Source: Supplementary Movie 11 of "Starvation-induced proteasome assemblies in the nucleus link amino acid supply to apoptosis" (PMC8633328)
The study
The authors deprive cultured mammalian cells of nutrients and ask what happens to the proteasome, the large complex that degrades ubiquitin-tagged proteins. They use immunostaining, live imaging and drugs that alter amino acid supply or use.

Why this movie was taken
It is part of a set of experiments testing whether amino acid availability affects the proteasome's behaviour during starvation. IMR90 cells (normal human lung fibroblasts) stably express PSMB4-GFP, a subunit of the proteasome's catalytic core tagged with GFP (green). They are kept in HBSS, a salt solution with glucose but no amino acids or serum, plus 100 µM chloroquine, which blocks autophagy and so the recycling of amino acids through it. Single panel, live widefield fluorescence, 63x objective, one image about every 5 min; the printed clock runs from 0 to about 3 h 41 min. How long the cells had been in HBSS and chloroquine at clock zero is not stated. Scale bar 10 µm. No untreated or chloroquine-free cells are shown in this file.

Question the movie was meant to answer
In starved cells with autophagy blocked, does the distribution of the tagged proteasome change over time, and if so when and where in the cell?

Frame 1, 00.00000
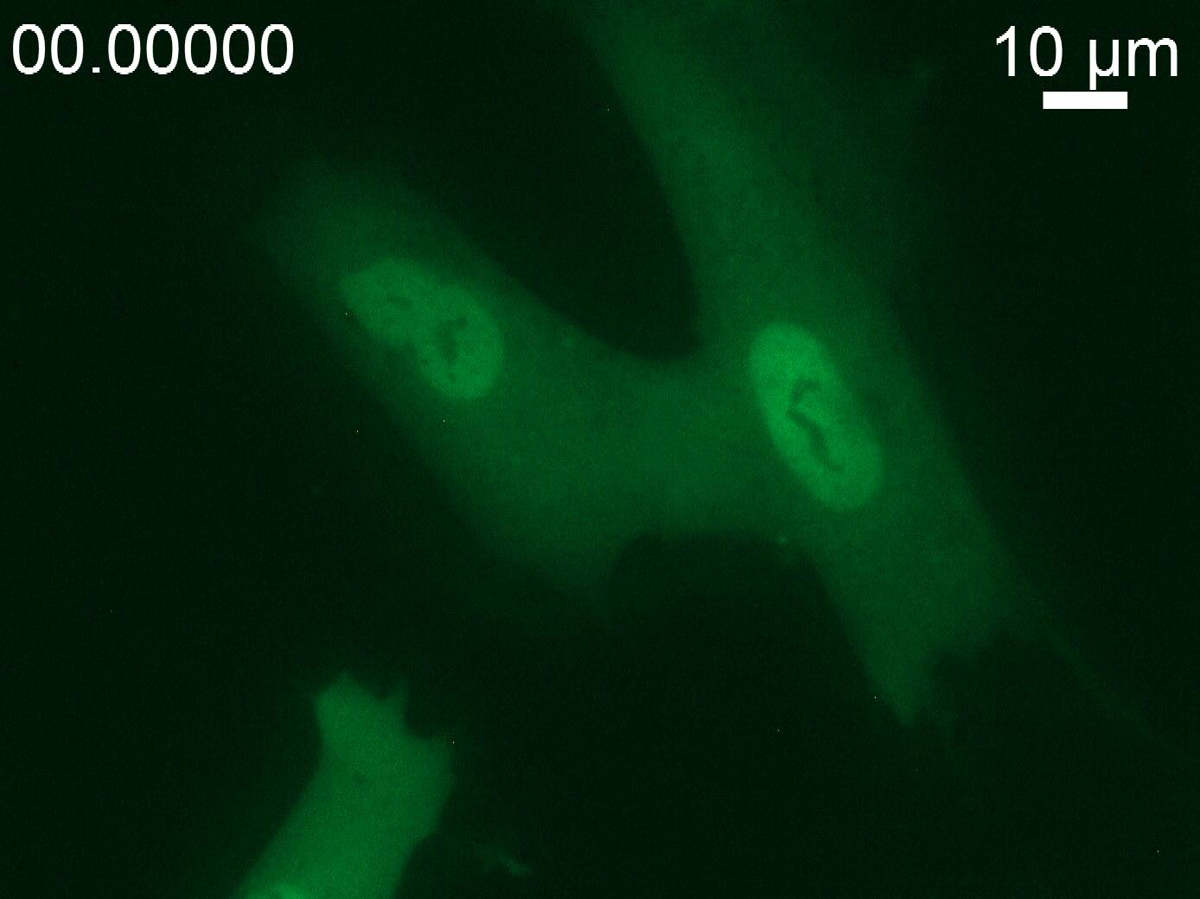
These lung fibroblasts hold their proteasomes dispersed through both nucleus and cytoplasm, with a higher concentration in the nucleus. Proteasomes degrade ubiquitin-tagged proteins to short peptides, which peptidases cut further into reusable amino acids. In HBSS the cells have glucose but no external amino acids, so they depend on internal supply from proteasomes and from autophagy, which delivers cargo to lysosomes. Chloroquine impairs lysosomal degradation and should close most of that second route, leaving proteasomes as a main source. The movie asks whether proteasomes then stay dispersed, gather into foci, as other work has described under some stresses, or shift between compartments.

PSMB4-GFP reports the catalytic core, presumably mostly in assembled particles, but not its activity. In the two cells whose nuclei are fully visible, the nucleoplasm is brighter than the cytoplasm and fairly even. The irregular dark areas inside each nucleus are probably nucleoli, which normally contain few proteasomes. The cytoplasm is smooth apart from a few faint specks, and neither nucleus contains distinct bright foci. The third cell shows mainly its cytoplasm, which is also diffuse. Because prior time in HBSS and chloroquine is unknown, this is a reference point within treatment, not an unstarved baseline.

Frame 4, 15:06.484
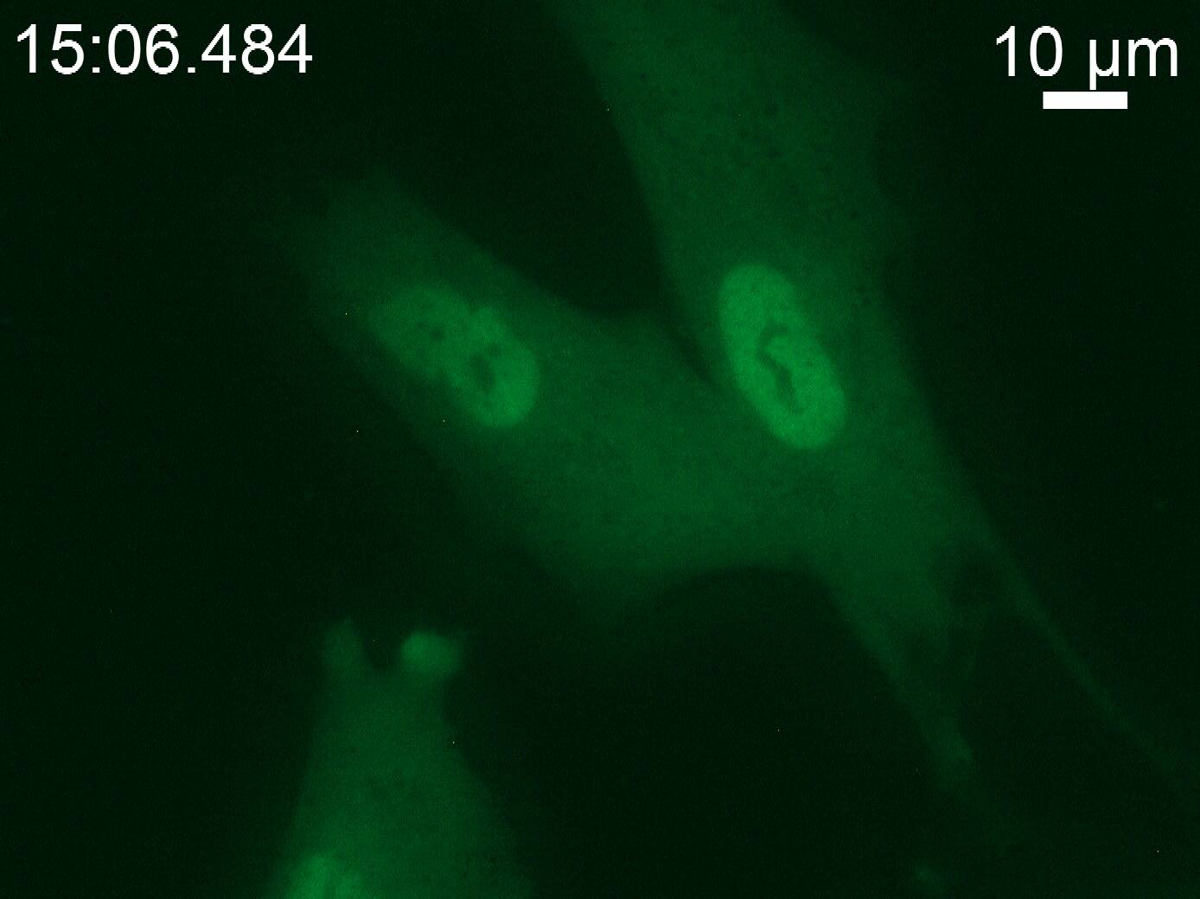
The proteasomes stay dispersed over these 15 minutes while the fibroblasts keep moving. PSMB4-GFP remains higher in the nucleoplasm than in the cytoplasm, is still excluded from the presumed nucleoli, and forms no distinct nuclear foci. Any response to amino acid shortage is therefore not yet visible as clustering or a clear shift between compartments.

The two fully visible nuclei move about 5 and 8 µm in different directions, which stage drift cannot explain. The body below the right nucleus, where the left and right cells meet or overlap and no boundary can be traced, draws its lower end into narrow tails. The third cell spreads and remodels its protruding edge into rounded lobes. Its body dims as it broadens, probably because a thinner cell gives less widefield signal, so this need not mean proteasome loss.

Small dark spots become clearer in the cytoplasm of the right and third cells. They are probably vesicles that exclude proteasomes, perhaps lysosomes swollen by chloroquine, though a focus change could also reveal them and no lysosomal marker is present.

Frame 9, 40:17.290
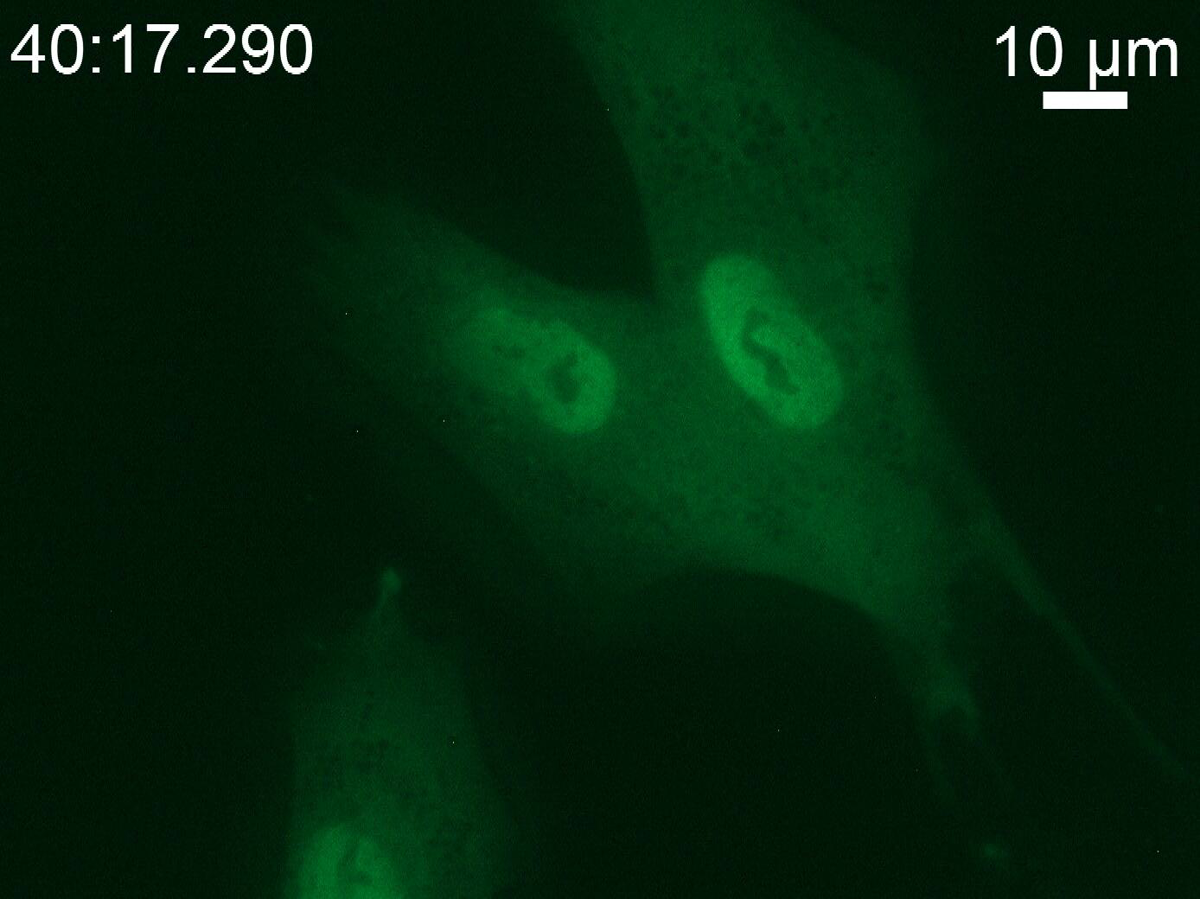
The fibroblasts now accumulate vesicles that exclude proteasomes, while the proteasomes themselves stay dispersed. Dark round spots up to about 1-2 µm wide grow more numerous and distinct, most clearly by 35-40 min beyond the nucleus of the right cell, and also in the third cell. The right cell's nucleolar outlines are similarly sharp at both times, so a focus change alone is a weaker explanation than before. Chloroquine, a weak base, becomes protonated and trapped in acidic compartments, which then swell with water. These are probably such lysosomes or late endosomes, suggesting the drug is acting, though not proving that autophagy is blocked.

PSMB4-GFP remains nuclear-enriched without distinct foci, including in the third cell's nucleus as it comes into view. The left nucleus moves nearly 10 µm toward the neighbouring cell, mostly by 30 min; its trailing end blurs, probably through tilt. The third cell withdraws its lobes by 30 min, then shows a thin process.

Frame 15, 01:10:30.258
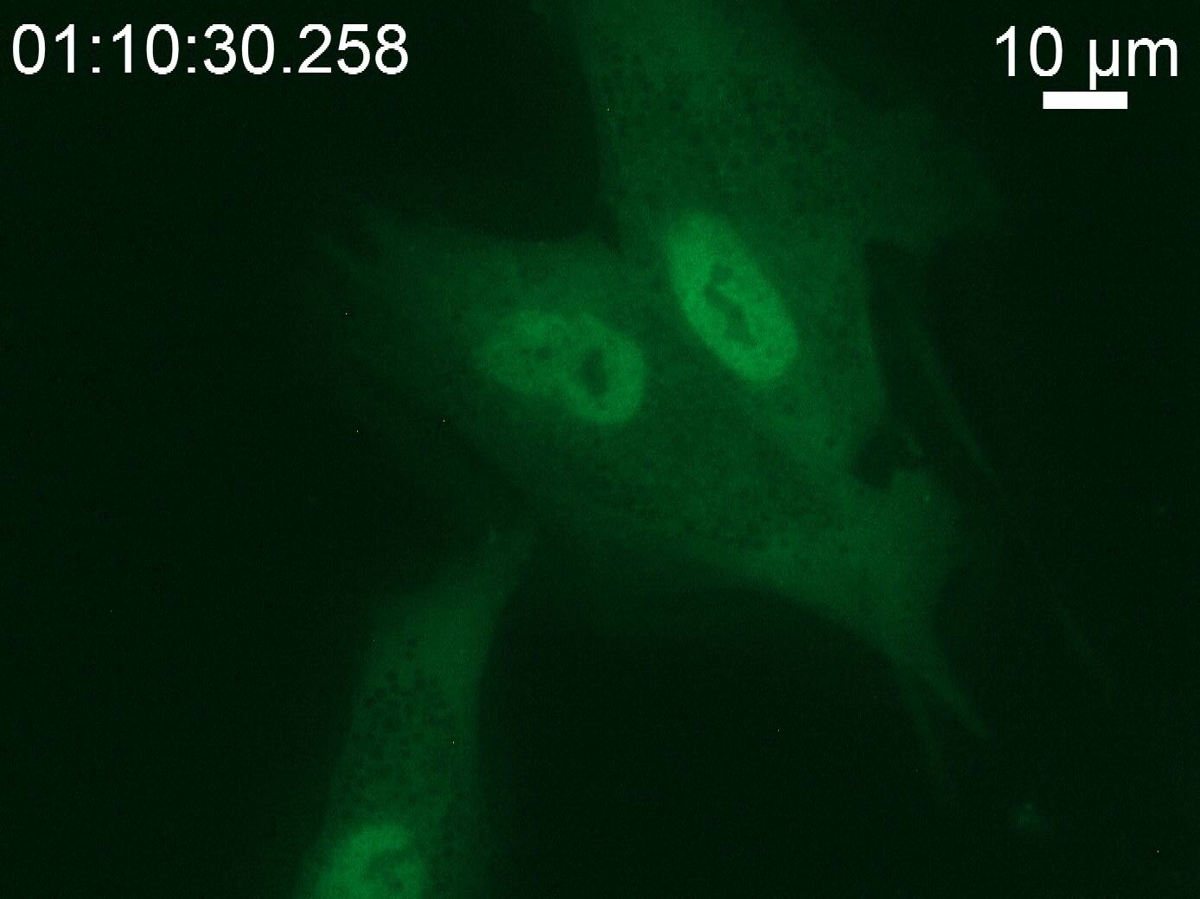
The right fibroblast pulls its rear forward and uncovers its overlap with the left cell, while proteasomes in all three cells stay dispersed. Its nucleus advances about 7 µm, a thin lamella spreads from its side, and after 1 h its trailing margin withdraws, opening a gap and leaving a thin strand that is probably a retraction fibre. Actomyosin contraction and adhesion release probably drive this, so starved cells still afford motility. The exposed boundary shows that the broad lower body, and at least some of its tails, probably belong to the left cell.

The third cell narrows and extends a process toward the left cell, reaching close to its margin. Proteasome-excluding vesicles become clearer there and below the left nucleus, consistent with continuing chloroquine action, although narrowing and thickening may sharpen their contrast.

PSMB4-GFP remains nuclear-enriched. Tiny specks in the left nucleus around 50-55 min do not persist and are no stronger than the ordinary mottling of the right nucleus, so they are not evidence of foci. The left nucleus's trailing end sharpens, supporting the earlier tilt explanation.

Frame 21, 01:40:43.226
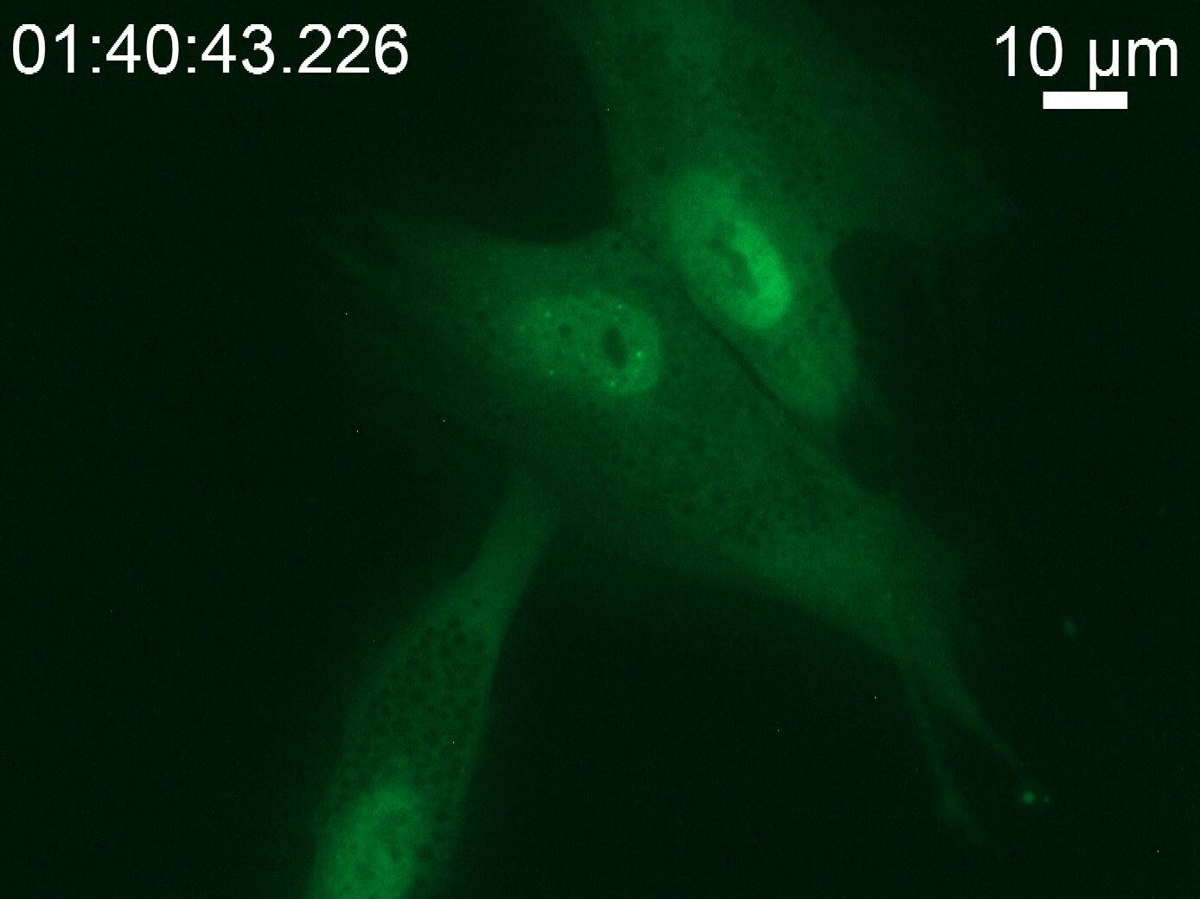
The left fibroblast now gathers some of its nuclear proteasomes into foci. Faint PSMB4-GFP points appear at about 1 h 15-20 min, one beside the large nucleolus is clear by 1 h 30, and about five small, round foci stand out by 1 h 40, mostly in the outer nucleoplasm. Because no such points stood out before 1 h 15 and some are present in every frame from then on, a passing focus change is a weak explanation. In other work, amino acid starvation gathers proteasomes with ubiquitin chains and the shuttle factor RAD23B into nuclear assemblies (PMC13465156). Something similar is plausible here, but the frames show neither partners nor fluidity. Most nuclear signal remains diffuse, and the cytoplasm shows no comparable foci.

The right nucleus shows no distinct foci, although its blurred end could hide some; the third is too blurred to judge. Whether the cells respond at different times is therefore still open.

The third cell's vesicles enlarge and pack into a foam, consistent with continued chloroquine swelling. The right cell retracts further, opening a narrow cleft along the left cell.

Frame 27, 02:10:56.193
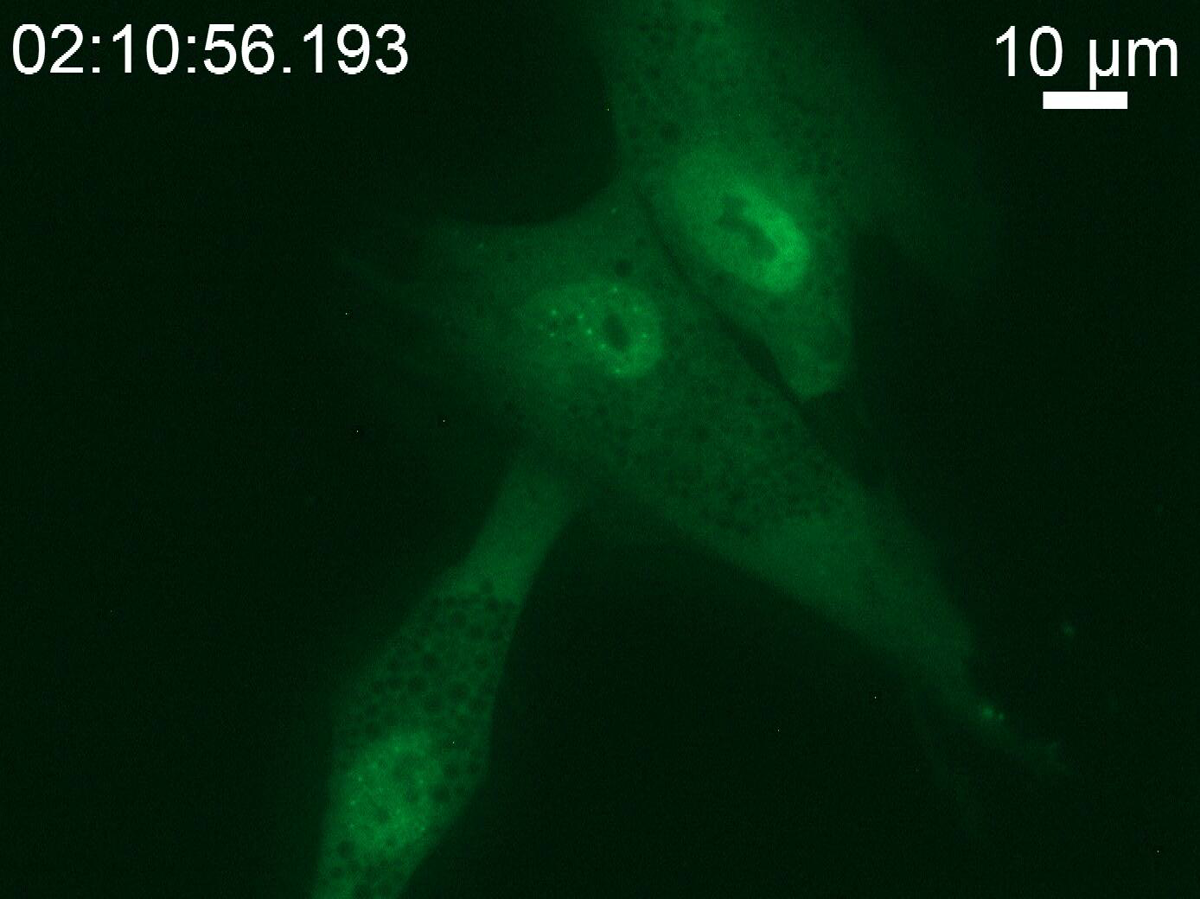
The left fibroblast now keeps its proteasomes in foci, while the third cell probably begins the same response. In the left nucleus, PSMB4-GFP points persist from frame to frame, and more stand out beside the large nucleolus and in the trailing half by 1 h 55 to 2 h 10. This persistence argues against noise and suggests stable assemblies, although most signal remains diffuse. As the third nucleus comes further into view, it shows small points by 2 h 05-2 h 10; overlying vesicles and changing focus make these less certain. The right nucleus still shows no distinct foci. Its nucleolar edges are sharp, but its upper end is blurred and a large nucleolus tolerates defocus better than a tiny point, so small foci could be missed and a real difference between the cells is not established.

Chloroquine-type vesicles enlarge or become clearer in all three cells, yet the cytoplasmic proteasomes form no comparable foci. That fits a nuclear response, but does not show whether amino acid shortage causes it.

The left cell keeps both branches of its tail. One branch grows out past a pair of bright particles while these are drawn about 11 µm toward the cell body, perhaps by retrograde actin flow. The cleft beside the right cell widens, so contractility and adhesion turnover continue.

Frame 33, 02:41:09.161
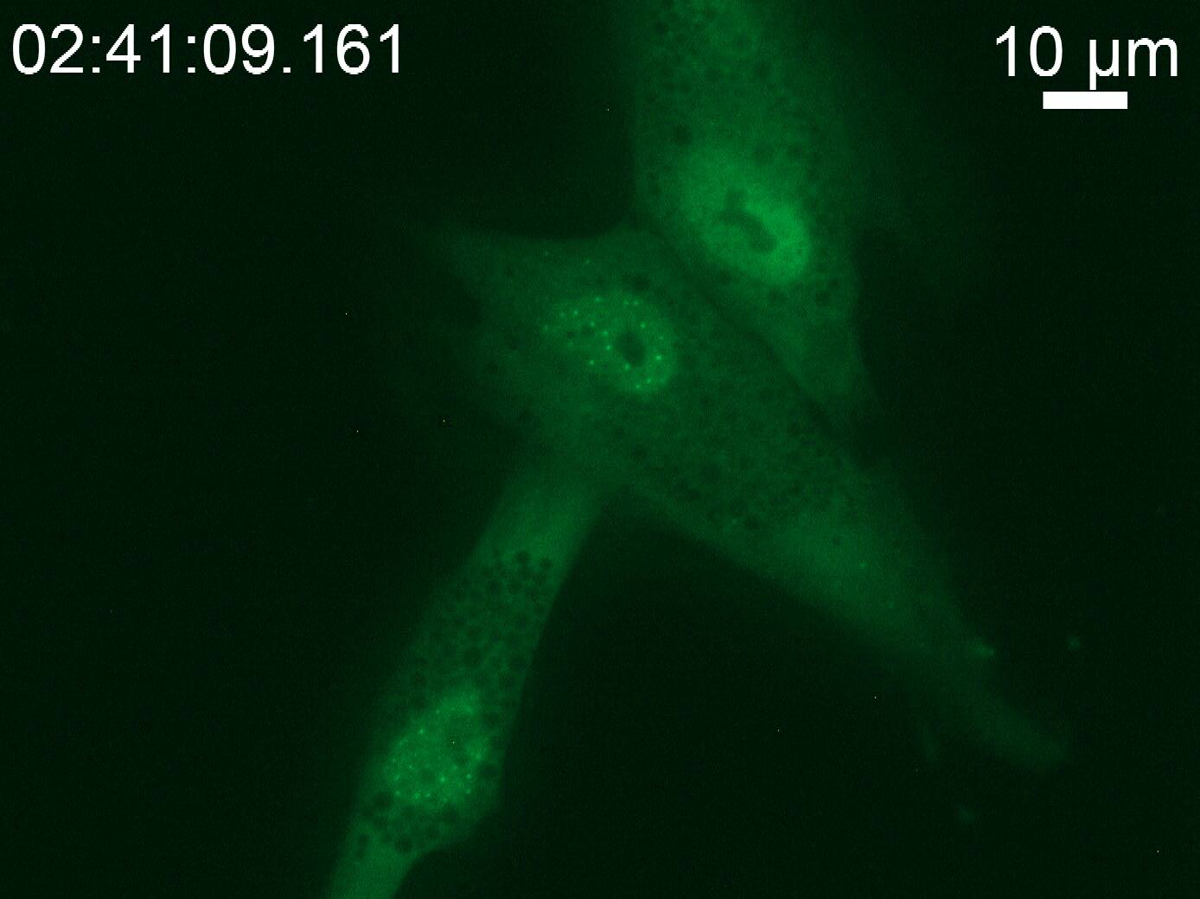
The third fibroblast now clearly gathers nuclear proteasomes into foci, confirming the tentative call at 2 h 10, and the right one probably holds some too. Many small PSMB4-GFP points fill the third nucleus and persist from about 2 h 25. The left nucleus carries more foci, now throughout the nucleoplasm but not in the nucleolus, with about 16 visible at 2 h 41 against about 8 at 2 h 10. At 2 h 31 about nine points also stand out in the right nucleus, where neighbouring frames show none to two. In that same frame the left nucleus's foci roughly double in contrast and vesicles sharpen, so focus was probably better, and the right nucleus's foci are probably small and usually out of focus. One frame cannot exclude a brief assembly.

Many small foci suggest assembly at many sites rather than at one hub. Between them, the left nucleoplasm stays about 1.6-2 times as bright as the cytoplasm, much as before foci formed, so the diffuse pool is not visibly depleted.

Cytoplasmic proteasomes stay largely diffuse around the swollen vesicles, despite a few isolated specks. The third cell's nucleus advances about 7 µm toward the left cell, behind a largely vesicle-free process that now abuts or overlaps it. By 2 h 41 the right cell spreads its lower margin again, nearly closing the cleft; motility continues as foci form.

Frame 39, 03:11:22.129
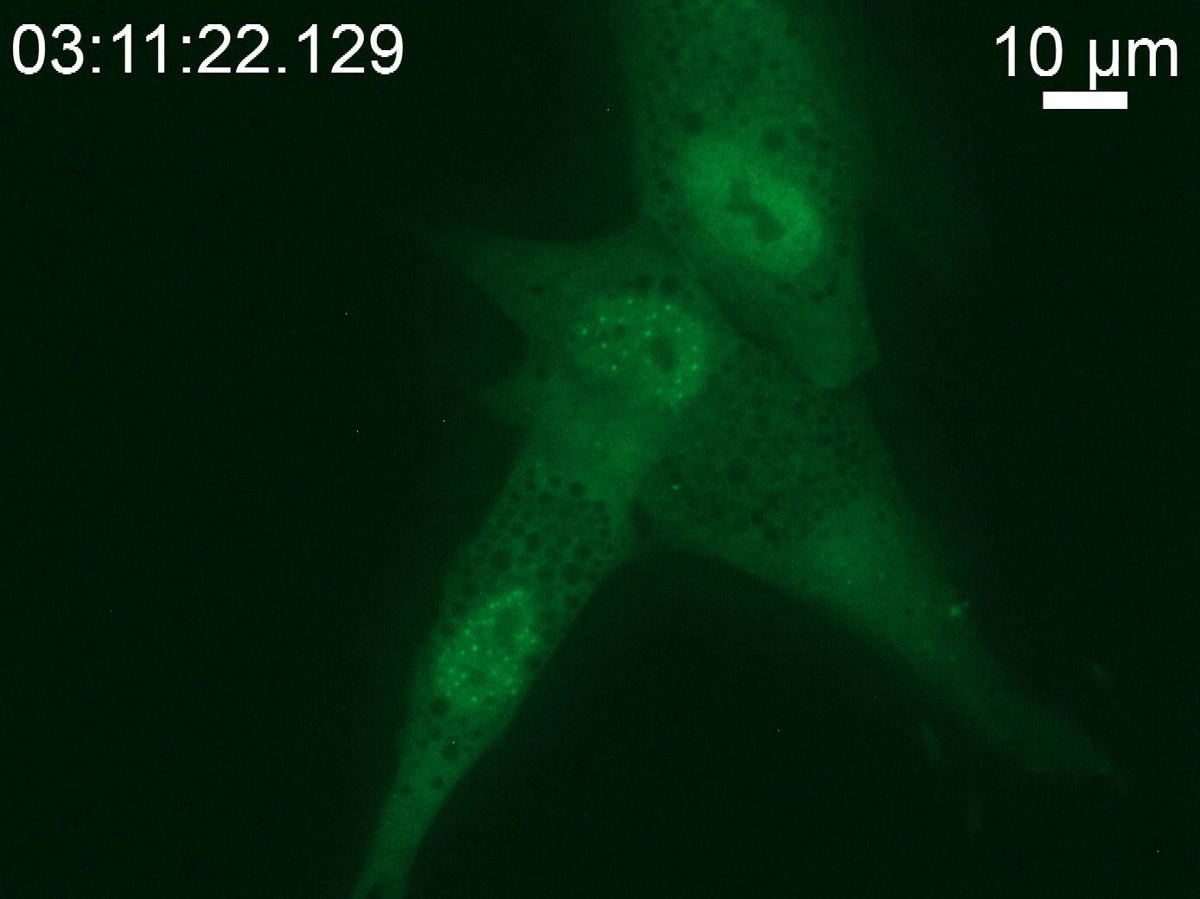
The third fibroblast carries its nuclear proteasome foci along as it migrates, so the foci behave as lasting parts of the nucleus. Its nucleus advances steadily by about 13 µm, while the rear narrows to a tail and the front extends farther over or under the left cell. Many small PSMB4-GFP points remain around the now clearer nucleolus. The left nucleus also keeps its foci as it shifts about 4 µm. In neither cell do they visibly coarsen into a few large bodies. Chromatin may hold them apart, as modelling suggests for nucleoli (PMC8613291), but single foci cannot be tracked reliably at 5-min intervals.

The right nucleus again looks diffuse, without the points it showed at 2 h 31. Its foci may have dispersed, or may be too small and out of focus to see, since nucleolar edges stay visible at a focus that hides small points. Large proteasome-excluding vesicles now surround this nucleus too, so the vacuolation attributed to chloroquine is common to all three cells while visible foci differ; that difference may be biological or optical. Cytoplasmic proteasomes stay mostly diffuse in all three cells.

